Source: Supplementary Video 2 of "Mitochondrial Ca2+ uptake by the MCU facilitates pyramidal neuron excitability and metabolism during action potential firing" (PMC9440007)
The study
The authors patch-clamp single pyramidal neurons in acute brain slices from young rats (17-28 days old), make them fire action potentials and use two-photon imaging to test what the mitochondrial calcium uniporter (MCU) does during firing.

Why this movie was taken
It compares two cortical pyramidal neurons, control (top) and Ru360 (bottom). Ru360 is an MCU inhibitor, dialysed into the cell from the patch pipette (20 µM). Both cells receive a 50 Hz, 4 s train of action potentials, driven by current pulses; the description marks it as "stim". Rainbow pseudocolour shows the change in fluorescence (ΔF/Fo) of Fluo5N, a low-affinity cytosolic calcium dye that brightens when calcium rises. The white line is the cell outline, derived from Alexa 594 filling the cell. The printed clock runs from -00:09 to 00:25, apparently min:s relative to stimulus onset. The frames seen show no scale bar or colour key, and cell parts are not labelled.

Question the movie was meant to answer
Does blocking the MCU change the cytosolic calcium signal during and after the train, in size, timing or location?

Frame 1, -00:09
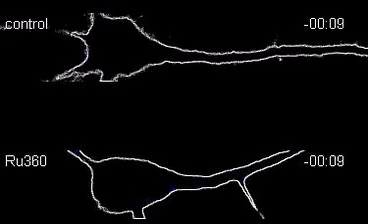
Both pyramidal neurons are at rest, nine seconds before the train, with cytosolic calcium at baseline: Fluo5N shows essentially no ΔF/Fo inside either outline, apart from faint specks in the Ru360 cell that are probably noise. Because the signal is normalised and the dye has low affinity, this silence does not show that absolute resting calcium is equal in the two cells.

Each neuron has a soma that tapers into a thick process, probably the apical dendrite, with thinner processes leaving the cell body. The Ru360 cell's dendrite also gives off a slender side branch.

In pyramidal neurons generally, each action potential invades the soma and proximal dendrites and opens voltage-gated calcium channels. Entering calcium is mostly bound by buffers, then removed by plasma-membrane pumps, sodium-calcium exchange, uptake into the endoplasmic reticulum and, when levels climb, by mitochondria. The MCU carries calcium into the matrix, driven by the inner-membrane potential, and that calcium can stimulate ATP production.

The 50 Hz train will load both cells with calcium. If mitochondria take up a substantial share, blocking the MCU should make the cytosolic rise larger or its recovery slower. With one cell per condition, differences in geometry or spike-evoked calcium entry could also contribute.

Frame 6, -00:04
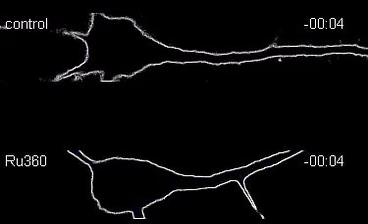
Both neurons stay at rest, and neither shows a sustained rise in cytosolic calcium between nine and four seconds before the train. Fluo5N ΔF/Fo stays near zero in the soma and the thick dendrite of each cell. The faint specks in the Ru360 cell come and go at different places from second to second, which supports reading them as noise rather than local calcium release.

The flat baseline shows that Ru360 in the pipette is not producing a visible calcium drift or spontaneous transients over these seconds. At rest, calcium leak and extrusion are probably balanced in both cells. In many cell types, MICU1 and its partners hold the uniporter mostly closed at resting calcium, so blocking it would be expected to change little here. A low-affinity dye could miss small resting differences, however, so the test of MCU uptake has to wait for the calcium load from the train.

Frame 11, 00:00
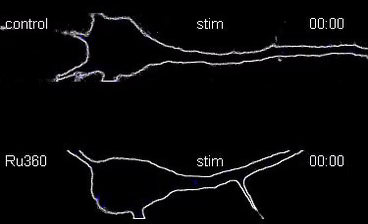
The train is now marked as on, but neither neuron has yet built up a clear cytosolic calcium load: Fluo5N ΔF/Fo stayed flat up to the mark, and the soma and main dendrite are still almost entirely at baseline. Frames come about 0.9 s apart and the clock shows whole seconds, so this frame could follow anything from no spikes to roughly twenty. A low-affinity dye reports little until calcium from many spikes has summed.

Faint signal does appear at the soma edge, basal processes and dendrite of the control cell, and at the soma edge and proximal dendrite of the Ru360 cell. Early entry through voltage-gated channels would be expected there, beneath the membrane and in thin processes with much surface per volume. However, the Ru360 specks are no stronger than one seen in its dendrite before the train, so this may be noise. The frame shows no MCU effect yet.

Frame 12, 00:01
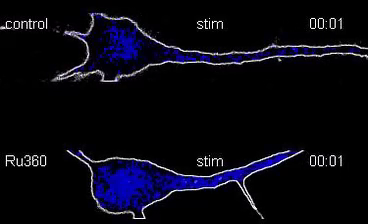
Both neurons are now loading with calcium: about 50 spikes into the train, entry through voltage-gated channels is probably outpacing buffering and clearance. Fluo5N ΔF/Fo has risen in the soma and along the main dendrite of each cell, as expected if spikes back-propagate into the dendrite.

The Ru360 neuron shows the broader, more continuous rise, whereas the control's is patchy and leaves much of its soma near baseline. This would fit mitochondria already taking up calcium through the MCU in the control, but larger spike-evoked entry or weaker buffering in this Ru360 cell could give the same picture.

In both somata the signal is strongest centrally, not beneath the membrane. Calcium can diffuse that far within a second, and the centre may include the nucleus, which lacks mitochondria; uneven dye signal could contribute. One dendritic speck in the Ru360 cell at stimulus onset coincides with a brighter spot now, so it may not have been random noise; a low-baseline pixel remains possible.

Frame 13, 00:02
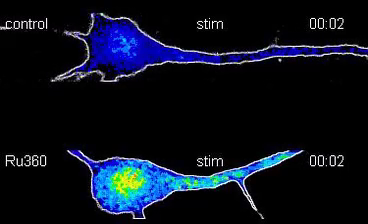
The Ru360 neuron is now accumulating cytosolic calcium much faster than the control, about 100 spikes into the train. In one second its Fluo5N ΔF/Fo climbs steeply through the soma and main dendrite, while the control's rise fills in most of the soma and dendrite but stays low.

The widening gap fits an MCU that takes up more calcium as the load grows; in other cells, rising calcium relieves MICU1 gating and opens the uniporter. With that route blocked, calcium would stay in the cytosol. Progressive saturation of buffers could also steepen the rise, and larger spike-evoked entry in this cell remains possible.

Both somata still peak centrally. Because that peak is strong even with the MCU blocked, a lack of mitochondria in the nucleus is probably not enough to explain it; different buffering or dye behaviour there may contribute. Brighter patches in the Ru360 dendrite lie near the earlier spots, so local differences there probably persist.

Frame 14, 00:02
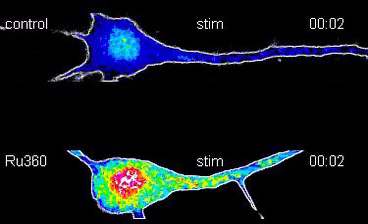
Both neurons are still gaining calcium mid-train, but the control gains it mainly within the soma's centre while the Ru360 cell gains it almost everywhere. In under a second, the control's central Fluo5N ΔF/Fo rises into a compact, rounded, sharply bordered domain, probably the nucleus, while the surrounding cytoplasm and dendrite stay low. In the Ru360 cell, the perinuclear cytoplasm and proximal dendrite also climb, and the centre reaches what may be the top of the display scale, which could hide further rise.

The restrained control cytoplasm fits mitochondria there taking up calcium through the MCU nearly as fast as spikes deliver it, though stronger buffering or weaker entry could do the same. Nuclear pores pass calcium, so diffusion alone should not hold nuclear free calcium above cytosolic calcium during a rise; the central excess in both cells probably reflects partly different dye response or baseline there. Comparing cytoplasm with cytoplasm is therefore the safer MCU test.

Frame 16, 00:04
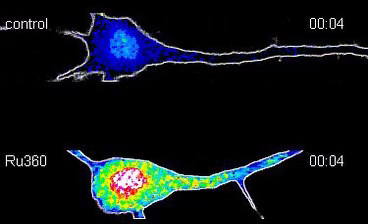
The train has just ended, and with spike-driven calcium entry switched off, clearance now dominates in both neurons, far more completely in the control. Before it ended the cells had already parted: the control's cytoplasm had stopped rising and its dendrite was falling along its whole length while the stimulus was still marked on, so removal there had overtaken entry. Mitochondrial uptake recruited by the load could do this, but weaker calcium channel opening or failing back-propagation late in the train could too. The Ru360 cell meanwhile still gained a little in the cytoplasm and proximal dendrite, around its saturating centre.

After the stimulus, the control's dendrite drops almost to baseline within about a second and its soma dims. The Ru360 soma and proximal dendrite stay high, with the loss clearest in the distal dendrite. In both cells the dendrite empties from its far end first, as expected where membrane pumps and exchangers serve a small volume.

The Ru360 decline shows that some non-MCU clearance still works. The lingering load fits the loss of mitochondrial uptake, but this cell also started from a higher peak, so slower removal needs a comparison of fractional decay. Central saturation hides early recovery there.

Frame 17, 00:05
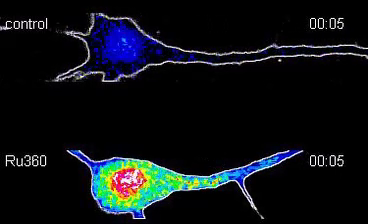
Both neurons are still clearing calcium about a second after the train, but the control has lost most of its load while the Ru360 cell has lost only a small part. In the control, the somatic cytoplasm is breaking up towards baseline, with visible signal over only about a quarter of its area. The central domain has dimmed to less than half its peak, yet it still stands out from the cytoplasm, although its border is softer. Nuclear calcium is probably draining through the pores into cytoplasm that is emptying ahead of it.

In the Ru360 neuron, the centre is coming off the top of the scale, the surrounding cytoplasm dims slightly, and the dendrite beyond the branch falls further. The soma and proximal dendrite stay high, with the brighter dendritic patches still in place. Pumps and exchangers are probably removing calcium there without mitochondrial help, fastest where membrane area is large for the volume.

The Ru360 cytoplasm loses a smaller fraction of its signal than the control's, so its higher peak alone is a weaker explanation. Pumps saturated by the larger load could still contribute, and without a colour key the comparison is approximate.

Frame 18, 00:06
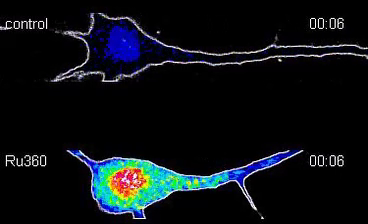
The control neuron has now cleared nearly all its cytosolic load, about two seconds after the train, while the Ru360 neuron is still partway through. In the control, Fluo5N ΔF/Fo is near baseline in the dendrite and outer soma, leaving a weak but distinct central domain: the cytoplasm has emptied faster than the probable nucleus. A nuclear lag is plausible during decay, because nuclear calcium must leave through the pores before it can be pumped out. The dye may contribute, since a related dye, Fluo-4, binds calcium more tightly in the nucleus than in the cytoplasm of heart cells (PMC6373492).

In the Ru360 neuron, the somatic cytoplasm and the dendrite fall clearly, and the part of the centre at the top of the scale shrinks by about two fifths. Clearance without the MCU is therefore substantial but slow relative to the load, probably relying on pumps and exchangers. The brighter patches in the proximal dendrite fade but stay in place, suggesting fixed local differences in dye or buffering rather than moving calcium.

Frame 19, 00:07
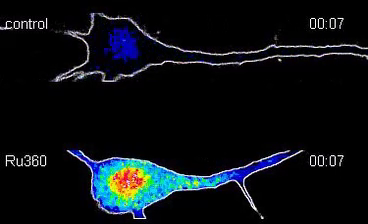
The control neuron's cytoplasm is now essentially back to baseline about three seconds after the train, while the Ru360 neuron is still draining slowly. In the control, only the central domain, probably the nucleus, keeps a weak Fluo5N signal, and it is breaking up from its edges as it approaches the display threshold. If mitochondria took up calcium during the train, they must eventually release it, in neurons largely through sodium-calcium exchange. No cytosolic tail is visible here, so any release is probably slow enough for pumps to match, or too small for this low-affinity dye.

In the Ru360 neuron, the centre has mostly left the top of the scale and the somatic cytoplasm dims modestly. The basal process and the dendrite around and beyond the branch are already low, leaving the load in the soma and proximal dendrite. This fits extrusion across the membrane, slowest where volume is large, but uptake into the endoplasmic reticulum could contribute.

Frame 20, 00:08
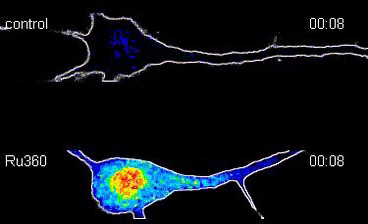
The control neuron has almost finished its recovery about four seconds after the train, while the Ru360 neuron keeps losing calcium slowly. In the control, the central domain, probably the nucleus, breaks into scattered Fluo5N pixels near the display threshold, so its last excess calcium is draining into cytoplasm already at baseline.

In the Ru360 neuron, the centre no longer reaches the top of the scale, so its decay can now be followed. The somatic cytoplasm dims slightly, the proximal dendritic patches fade in place, and the far end of the dendrite nears baseline.

That dendrite allows a fairer test: beyond the branch its signal was already low a second ago, yet most of it persists, whereas the control dendrite emptied from a low level within about a second. This makes pump saturation by a large load a weaker explanation and favours a missing MCU sink. However, calcium diffusing from the loaded proximal dendrite, or fewer pumps in this cell, could also prolong the signal.

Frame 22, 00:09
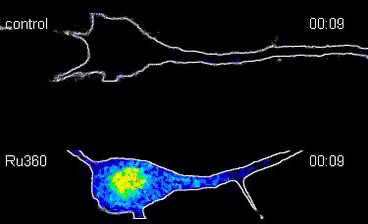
The control neuron has completed its visible recovery about five seconds after the train, while the Ru360 neuron still holds a somatic load that keeps draining. In the control, the last Fluo5N signal in the probable nucleus disappeared within about a second of its breaking up. Isolated specks remain, mainly at the edge of the dendrite. They are as small as the baseline specks of the Ru360 cell, although the control's dendrite had none before the train. They do not spread, so there is no clear sign of mitochondria returning calcium to the cytosol.

In the Ru360 neuron, the centre and the surrounding cytoplasm fall together, each by a little over a quarter since the last note, while keeping their contrast. This suggests that nuclear calcium is roughly following the cytoplasm, with removal from the cell, rather than passage through nuclear pores, probably limiting the decay. The dendrite beyond the branch now fragments near the display threshold and its far end is almost empty, leaving a gradient down from the soma. Membrane pumps and exchangers can therefore clear calcium without the MCU, but slowly; calcium diffusing out from the soma probably prolongs recovery in the proximal dendrite.

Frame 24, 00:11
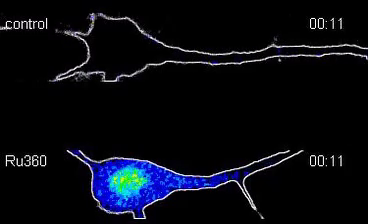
The Ru360 neuron is still clearing calcium about seven seconds after the train, and its remaining load is contracting towards the soma. Over about two seconds, Fluo5N ΔF/Fo falls steadily in the centre and the surrounding cytoplasm. The centre stays brighter, so removal from the cell still looks like the limiting step, although altered dye behaviour in the nucleus could maintain that contrast.

The dendrite beyond the branch is now almost at baseline, and the proximal patches have largely faded in place. This fits extrusion being quickest where membrane is plentiful for the volume, with the soma as the last reservoir.

The Ru360 cytoplasm is now approaching the low range from which the control's emptied within about two seconds. How long it takes from here will test a missing MCU sink against pumps merely saturated by a larger load, though fewer pumps in this cell could also slow it. The control stays at baseline, with no visible late rise from mitochondrial calcium release.

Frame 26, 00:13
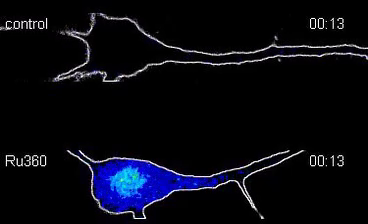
The Ru360 neuron is nearing the end of a slow recovery about nine seconds after the train, with its remaining calcium load now mostly in the soma. Fluo5N ΔF/Fo in the somatic cytoplasm has settled to a low, nearly even level, and gaps at baseline are opening along the soma's basal edge. The basal process has emptied and the dendrite near the branch is breaking up, as expected if membrane pumps and exchangers drain the periphery first.

The centre keeps dimming and now stands out as a compact, bordered domain, much like the control's late in its train. Its appearance in both cells at low cytoplasmic signal suggests a property of the probable nucleus or of the dye there, rather than of the MCU.

The cytoplasm has reached the low range but has not emptied, so the test against pump saturation is still open; continued slow loss from here would favour a missing MCU sink. The control stays at baseline.

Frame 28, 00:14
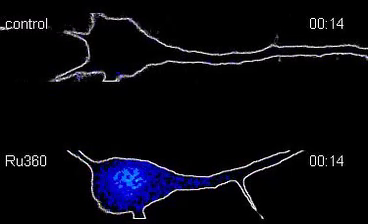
The Ru360 neuron is in the last stage of its slow recovery about ten seconds after the train, with its cytoplasmic calcium now slipping towards the display threshold. Over about a second, the somatic cytoplasm goes from nearly continuous Fluo5N signal to a broken pattern with gaps, most of them near the membrane and in the proximal dendrite. Extrusion across the membrane would empty this rim first, but calcium should nearly even out across the soma during such a slow decay, so weak dye signal at the thin edges may contribute.

The centre, probably the nucleus, dims and fragments along with the cytoplasm, so it still seems to follow cytoplasmic clearance.

The cytoplasm dropped below the control's peak level about two seconds ago and still shows signal over about two thirds of its area, whereas the control's fell from that level to about a twentieth of its area in the two seconds after its train. This modestly favours a missing MCU sink over saturated pumps, though fewer pumps in this cell remain possible. The control stays at baseline apart from noise-sized specks, one of them at its basal edge.

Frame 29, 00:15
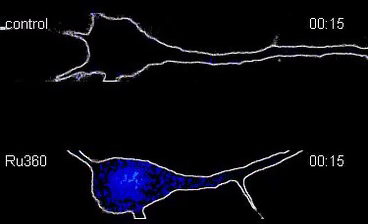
The Ru360 neuron is still losing calcium about eleven seconds after the train, with its probable nucleus and cytoplasm both dimming towards baseline. In about a second, the brighter Fluo5N core shrinks to a few pixels, but the central domain remains fully covered by weak signal while the cytoplasm around it drops to under half coverage. The centre therefore still stands out. Gaps widen in the cytoplasm, especially where the soma tapers into the dendrite.

The proximal dendrite loses a smaller share than the soma's cytoplasm and is now about as faint. Diffusion from the soma may be resupplying it, although differences this close to the display threshold are uncertain.

The cytoplasm loses roughly half as much signal per second as just after the train, although its remaining signal is many times smaller. Removal has therefore slowed less than simple proportion to the visible load would predict, which could mean that pumps were partly saturated early on; the coarse colour steps and display threshold leave this uncertain. If the MCU block is complete, calcium that mitochondria took up through the MCU cannot be feeding this tail; slow release from the endoplasmic reticulum could. The control stays at baseline.

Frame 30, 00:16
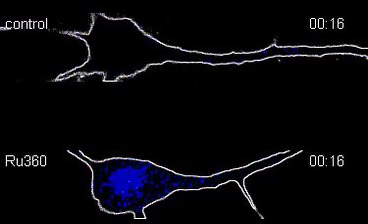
The Ru360 neuron's cytoplasm is now emptying to near baseline about twelve seconds after the train, leaving a weak signal mainly in the soma's centre. Fluo5N signal breaks into scattered pixels across the outer soma, and the proximal dendrite loses most of what it held a second ago. Any resupply by diffusion from the soma is therefore no longer enough to sustain it.

The centre, probably the nucleus, is still nearly continuous while the surrounding signal drops out. Both regions are fading, so the centre may simply start higher rather than drain later.

The control reached a similar state, a weak centre in nearly empty cytoplasm, about two to three seconds after its train. From the control's own peak level, the Ru360 cytoplasm took nearly four seconds to get here, and its proximal dendrite was slower by a factor of about two. Slower removal at matched low levels supports a missing MCU sink over pump saturation alone. The difference in the cytoplasm is modest, however, so most of the extra delay was spent draining the larger load above the control's range, where no comparison is possible. Weaker extrusion in this cell also remains possible. The control shows only noise-sized dendritic specks.

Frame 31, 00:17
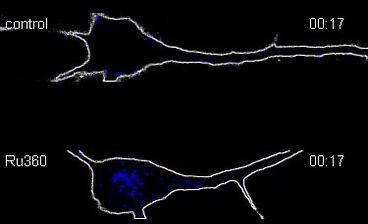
The Ru360 neuron has almost completed its recovery about thirteen seconds after the train, and its probable nucleus is now losing the last visible calcium excess. Within about a second, the central Fluo5N signal breaks from a nearly continuous patch into scattered pixels and the outer soma empties almost completely, while a few faint specks persist in the proximal dendrite. The control reached a similar state about four seconds after its train, so this cell took roughly three times as long.

This last step, however, is about as quick as the control's. MCU uptake should matter least near resting calcium, where the uniporter is mostly closed, so pumps and exchangers could finish the job similarly in both cells. That slightly weakens the idea of fewer pumps in the Ru360 cell, but crossing the display threshold can make a slow decline look abrupt.

The control stays at baseline, with only noise-sized specks at the soma edge and in the dendrite.

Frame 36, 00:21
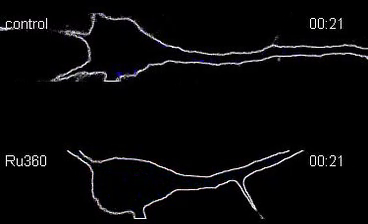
The Ru360 neuron has now completed its visible recovery, so its membrane pumps and exchangers, perhaps with help from the endoplasmic reticulum, can restore low cytosolic calcium without the MCU. Within about a second of the last note, the Fluo5N signal in the probable nucleus falls almost to nothing, roughly 14 seconds after the train, compared with about five seconds in the control. The soma then stays at baseline.

A few faint pixels in the proximal dendrite briefly outlast the somatic signal, then fade to shifting, noise-sized specks. The soma was therefore not clearly the last site to empty, as I had suggested, although so weak a difference may only reflect local dye signal.

The return to baseline argues against lasting damage or calcium leak as the cause of the prolonged load. It fits the loss of a fast mitochondrial sink, but weaker extrusion in this one cell remains possible. The control shows only flickering edge and dendritic specks, with no visible late mitochondrial release.

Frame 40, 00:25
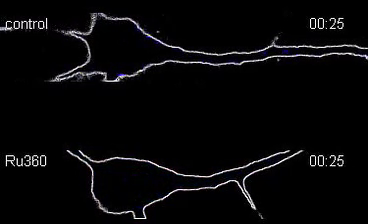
Both neurons stay at resting cytosolic calcium to the end of the movie, about 21 seconds after the train, so pumps and exchangers are keeping up with any leak or mitochondrial release. Fluo5N ΔF/Fo shows no spreading secondary rise in either soma or dendrite, though a low-affinity dye could miss slow release from the control's mitochondria.

The control's flickering specks are not all random: several, at the soma edge and along the dendrite, recur in nearly the same places, and none of these places was lit before the train. Low baseline dye signal or a slight shift at those edges is more likely than local calcium release, because nothing spreads from them, but a small residual rise there cannot be excluded.

Overall, the Ru360 neuron developed a larger and more widespread cytosolic load and took roughly 14 seconds to clear it, against five in the control. From matched low levels, its cytoplasm emptied about one and a half times more slowly and its dendrite two to three times more slowly, while the last part of the nuclear decay was equally quick. This fits mitochondria limiting the rise and speeding early recovery through the MCU, while other routes finish the job. With one cell per condition, different calcium entry, buffering or extrusion remains possible.

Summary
Spikes admit calcium through voltage-gated channels; buffers, pumps, exchangers and organelles then restore resting levels. Both pyramidal neurons stayed at rest from -00:09 to stimulus onset. By 00:01 both were loading, and by 00:02 the Ru360 cell had pulled far ahead through soma and proximal dendrite, while the control's rise stayed low outside a central domain, probably the nucleus. Late in the train the Ru360 cell still rose slightly, whereas the control's cytoplasm had levelled off and its dendrite was already falling, so removal there had overtaken entry.

After the train ended near 00:04, the control dendrite emptied within about a second, its cytoplasm by about 00:07 and its centre by 00:09. The Ru360 cell drained first from its distal dendrite and basal process, then more slowly from soma and proximal dendrite, reaching baseline near 00:18. Both then stayed quiet to 00:25, apart from small specks. Mitochondria probably act as a fast sink during heavy firing, while pumps and exchangers, perhaps with endoplasmic reticulum, can finish recovery without the MCU.

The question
The movie answers this partly. The differences between these two cells are clear: the Ru360 cell had a larger rise (00:01-00:04), reaching the apparent top of the scale at its centre, and visible recovery took about 14 s after the train, against five (00:05-00:18). The rise began at about the same time in both. It occupied soma and dendrite in both, but was much stronger in the Ru360 cytoplasm and proximal dendrite. The longer recovery is not only a matter of the larger load: from matched low levels the Ru360 cytoplasm emptied about 1.5 times more slowly and the dendrite two to three times more slowly. The last part of the nuclear decay was equally quick, as expected if the uniporter closes near resting calcium. This fits MCU uptake limiting the rise and speeding clearance. One cell per condition cannot prove that blocking the MCU is the cause: calcium entry, buffering, extrusion or off-target Ru360 effects could differ. Central saturation and the missing colour key prevent exact comparison.

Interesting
1. Both cells show a bordered central domain with higher ΔF/Fo than the cytoplasm. I am fairly confident it is the nucleus: the study's other movie shows a similar large, mitochondria-free centre in a pyramidal soma. I am unsure that its free calcium is higher, because calcium crosses the nuclear envelope freely in hippocampal neurons (PMC1950097) and the related dye Fluo-4 binds calcium more tightly in heart-cell nuclei (PMC6373492). In-cell dye calibration and a nucleus-targeted calcium sensor would test this.

2. The Ru360 cell's proximal dendrite has brighter patches that stay in place as they rise and fade (00:02 to about 00:09). They could mark local channels, calcium stores or low dye baseline. I favour dye baseline, with low confidence. Repeated trains, a ratiometric indicator and blocking store release would separate these.

3. The control shows no spreading late cytosolic rise after its recovery (00:09-00:25), only specks that recur at a few edge and dendritic sites. Mitochondria probably hold their calcium and release it slowly: in the study's other movie, after the same train, the mitochondrial signal rises later than the cytosolic one and keeps about four fifths of its peak rise some 33 s later, and in mouse cortical neurons large mitochondrial loads decay with a slow time constant of about 22 s (PMC8906805). A matrix sensor with a high-affinity cytosolic dye, with and without blocking mitochondrial sodium-calcium exchange, would test whether slow release explains this cell.

